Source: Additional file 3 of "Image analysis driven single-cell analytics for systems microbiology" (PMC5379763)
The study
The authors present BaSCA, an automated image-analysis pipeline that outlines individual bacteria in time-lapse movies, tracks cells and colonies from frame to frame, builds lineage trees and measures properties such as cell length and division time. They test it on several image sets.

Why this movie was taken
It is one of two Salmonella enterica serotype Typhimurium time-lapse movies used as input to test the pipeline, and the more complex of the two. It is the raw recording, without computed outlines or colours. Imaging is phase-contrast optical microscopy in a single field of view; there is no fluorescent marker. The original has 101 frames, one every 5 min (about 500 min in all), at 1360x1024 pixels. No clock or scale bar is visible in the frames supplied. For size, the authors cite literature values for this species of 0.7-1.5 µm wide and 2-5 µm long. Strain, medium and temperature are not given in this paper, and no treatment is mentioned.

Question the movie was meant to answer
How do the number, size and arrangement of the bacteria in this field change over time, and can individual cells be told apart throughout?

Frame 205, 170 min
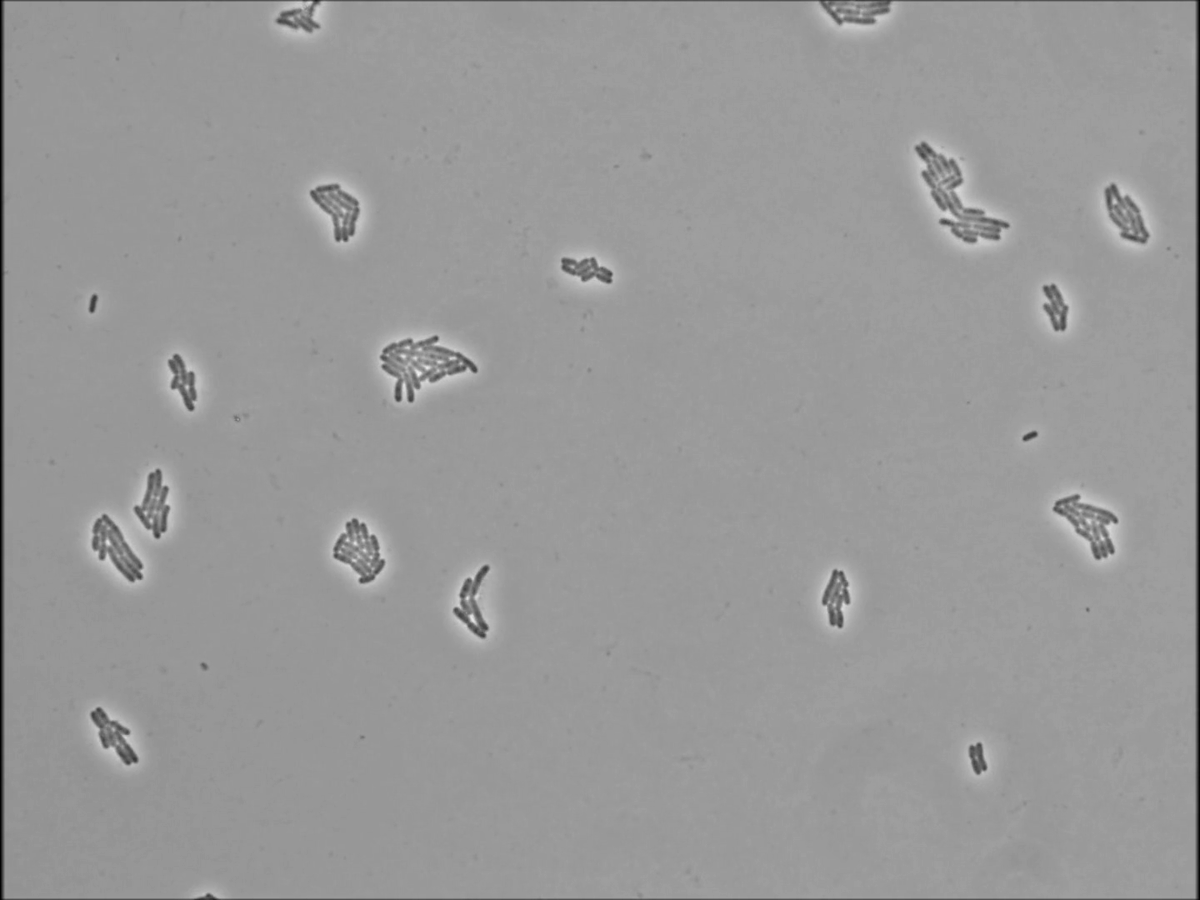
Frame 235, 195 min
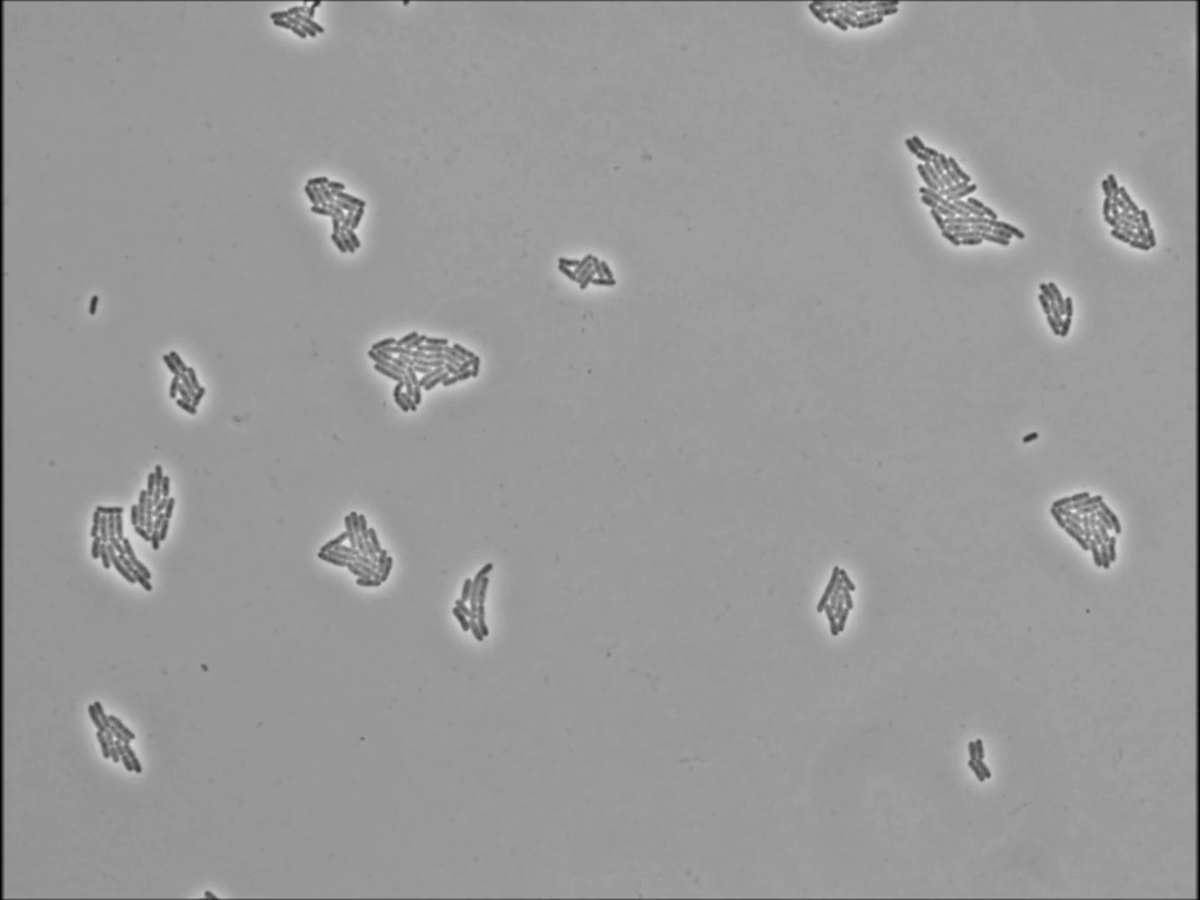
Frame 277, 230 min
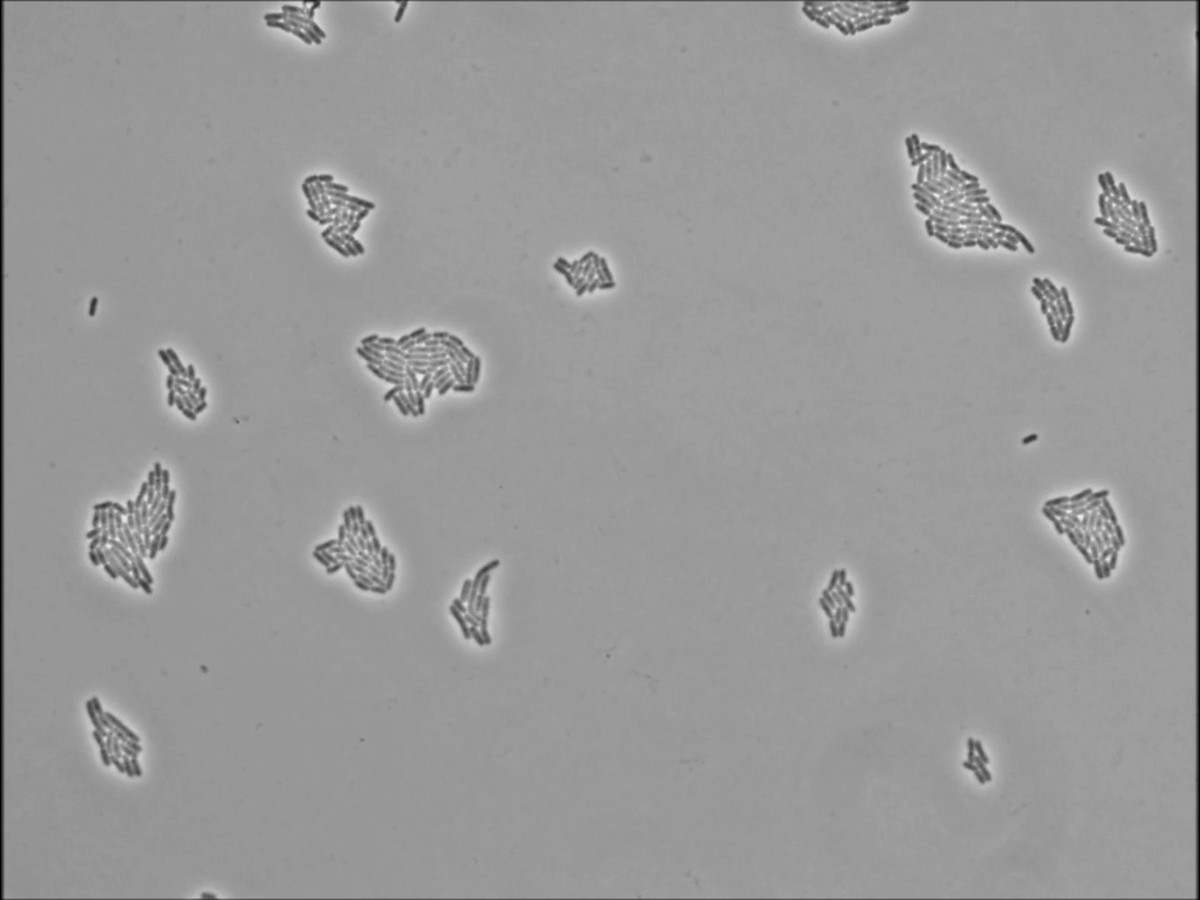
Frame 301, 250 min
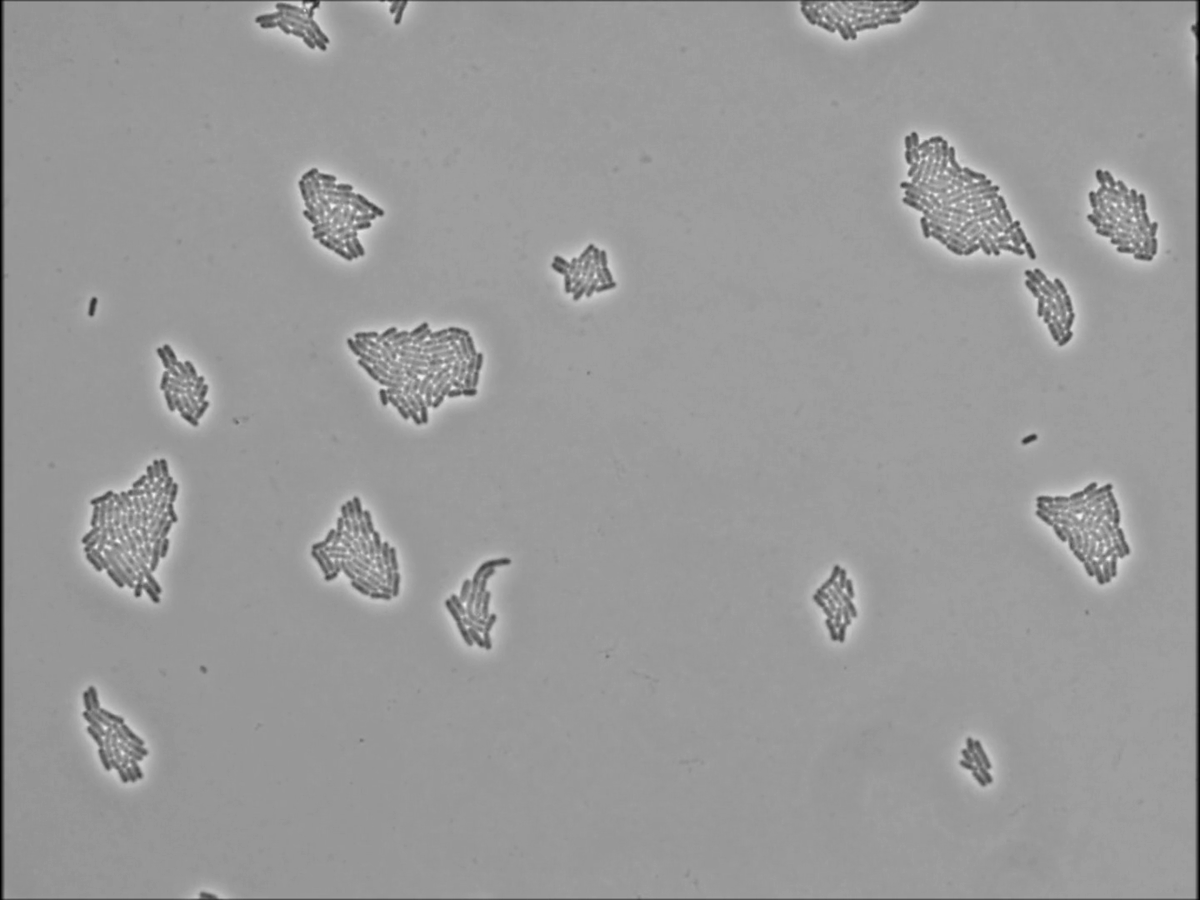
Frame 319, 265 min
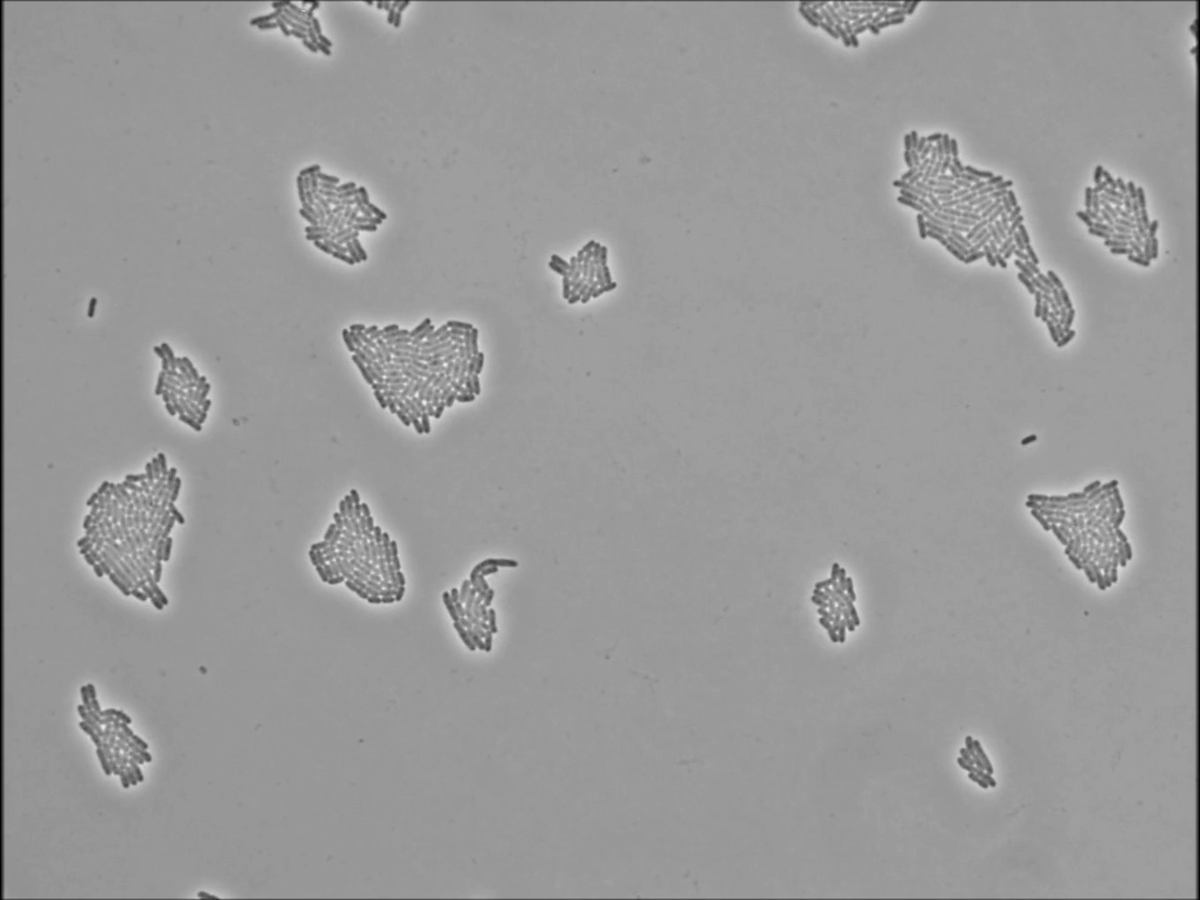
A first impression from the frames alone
Field-wide growth stall that starts and reverses at once in all families. Colony outlines barely change between about 205 and 230 min (compare 214 and 228 min), then all families enlarge again, from the four-cell late family to the largest colony. Simultaneous onset and recovery at all sizes excludes crowding and makes depletion unlikely. Some division continues and cells shorten, so septation outlasted elongation and a simple pause in recording would not fully explain it. A transient temperature, light or oxygen change is inferred; no treatment is described.

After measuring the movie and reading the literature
All Salmonella colonies briefly slow growth together
In both of the paper's independent Salmonella recordings, all 18 colonies that could be measured slowed their expansion, typically about three-fold, and recovered in roughly 40 minutes while cells went on dividing; why they slowed is not known.

The cause of this event could not be tested: the passages read give no timestamps, medium or temperature, and there is no recording at a controlled density. What can be said is what the bacteria did.

The first reader saw all Salmonella colonies in one field nearly stop enlarging between about 205 and 230 min and then grow again. This is real. Summed colony area was doubling 1.3 times per hour at 185-195 min, fell to about 0.3 at 215 min and was back to 1.05 at 240 min. All 15 measurable growing colonies slowed, 14 of them with a minimum within one image of each other, across a ten-fold range of area. It is a slowing, not a stop. No image was repeated, and brightness, sharpness and position were steady. One stricter mask failed in dense colonies, so the depth is approximate.

The companion movie, SalPhase, repeats it: 3 of 3 growing colonies fall from 1.2 to 0.39 doublings per hour at 365 min and recover by about 395 min.

In SalPhase division went on. Separable cells rose from 99 to 193 between 350 and 385 min while area rose 26%, and the division rate dipped only afterwards. A division wave was due anyway, and two earlier waves lowered the long-cell fraction almost as much without a stall. What stands out is the shortest class, 0.43 against at most 0.17 from 250 to 360 min, and an area per object below the previous trough. In Multi-SalPhase cells also shorten, but within a longer downward drift, and my counts there are unreliable. Shortened intervals between images would slow growth and division equally, so they fit poorly.

The first reader thought depletion unlikely. Simultaneity excludes crowding, but a resource shared through the pad can run low everywhere together. The dips are 150 min apart, at 4.2-4.5% and 2.9-3.1% field cover. That favours a density-dependent change in the medium, at about 50%. An external disturbance stays at about 40%: two fields are few, cover differs 1.5-fold, SalPhase recovered almost fully, and one event could have hit both if they shared a session with staggered starts.

The paper does not report the dip in what I read. Fig. 10 fits straight lines to cell number, which hides it; Fig. 17 shows late generations elongating more slowly and dividing shorter, with only length remarked on. Figs 1, 12 and 16 were not opened. The nearest opened work shows growth arrest and recovery in a carbon shift, and theory predicts division outpacing growth in a downshift. I score this as a new case of a known kind.

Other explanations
1. External disturbance such as temperature, light or handling (about 40%). For: sudden, all colonies at once, near-full recovery in SalPhase, similar shape in both. Against: it must have hit 2 of 2 recordings at different elapsed times; no focus, brightness or position jump in Multi-SalPhase, although a mild temperature dip need not leave one. One event would suffice if both fields were recorded in one session with starts 150 min apart; this could not be tested.
2. Shortened intervals between images (about 5%). For: it would slow all colonies equally. Against: during the SalPhase dip number growth was 1.6-1.8 doublings/h against area growth of 0.5-0.9, and number growth dipped only later, to 0.6-0.8 at k78-80. Caution: a division wave was already due; an earlier wave without any stall reached 2.2.
3. Focus or mask artefact, or piling up (under 5%). For: masks of dense colonies depend on focus, and the level-24 mask failed. Against: flat sharpness, two masks agree, visible by eye in single-layer colonies.
4. Crowding within colonies (under 2%). Against: small and large colonies slow together.

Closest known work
Nearest opened: PMC3640066 (passages). E. coli microcolonies shifted from glucose to lactose: elongation falls rapidly in most cells and later resumes. Differs: shift imposed by flow, recovery delays broad (mean 79 min), some cells never slow.
PMC8557071 (opened, passages): same group; its Dataset 2 matches Multi-SalPhase in species, 101 frames and 5-min sampling. Reports division length falling with generation and multimodal distributions; no transient slowing in time in the passages read.
PMC10163005 (opened, passages): E. coli theory in which a downshift favours division over growth and size falls quickly. Same pattern, no colony data of this kind.
PMC9884231 and PMC7763551: not opened, search results only.
Reference 13 was not located. What is left as new: an unreported, colony-synchronous, reversible slowing in these two Salmonella recordings. The type of response is known.

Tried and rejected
A fixed-threshold mask lost colony interiors. A closing-based mask was filled from the dark frame border and gave constant area. The level-24 mask fragmented and gave negative rates. A possible second reversible stall at 455-465 min, suggested by the frame-difference trace, was not supported: growth there is a continuous late decline.
Object counts in Multi-SalPhase merge cells before about k38 and over-split some later, so they are not used as evidence for continued division. The long-cell fraction alone was rejected as a signature in SalPhase: it fell by about 0.4 in two earlier division waves with no stall (0.95 to 0.55, k52-58; 0.83 to 0.46, k61-67). Only the rise of the shortest class (peak 0.43 against at most 0.17 between k50 and k72) stands out.

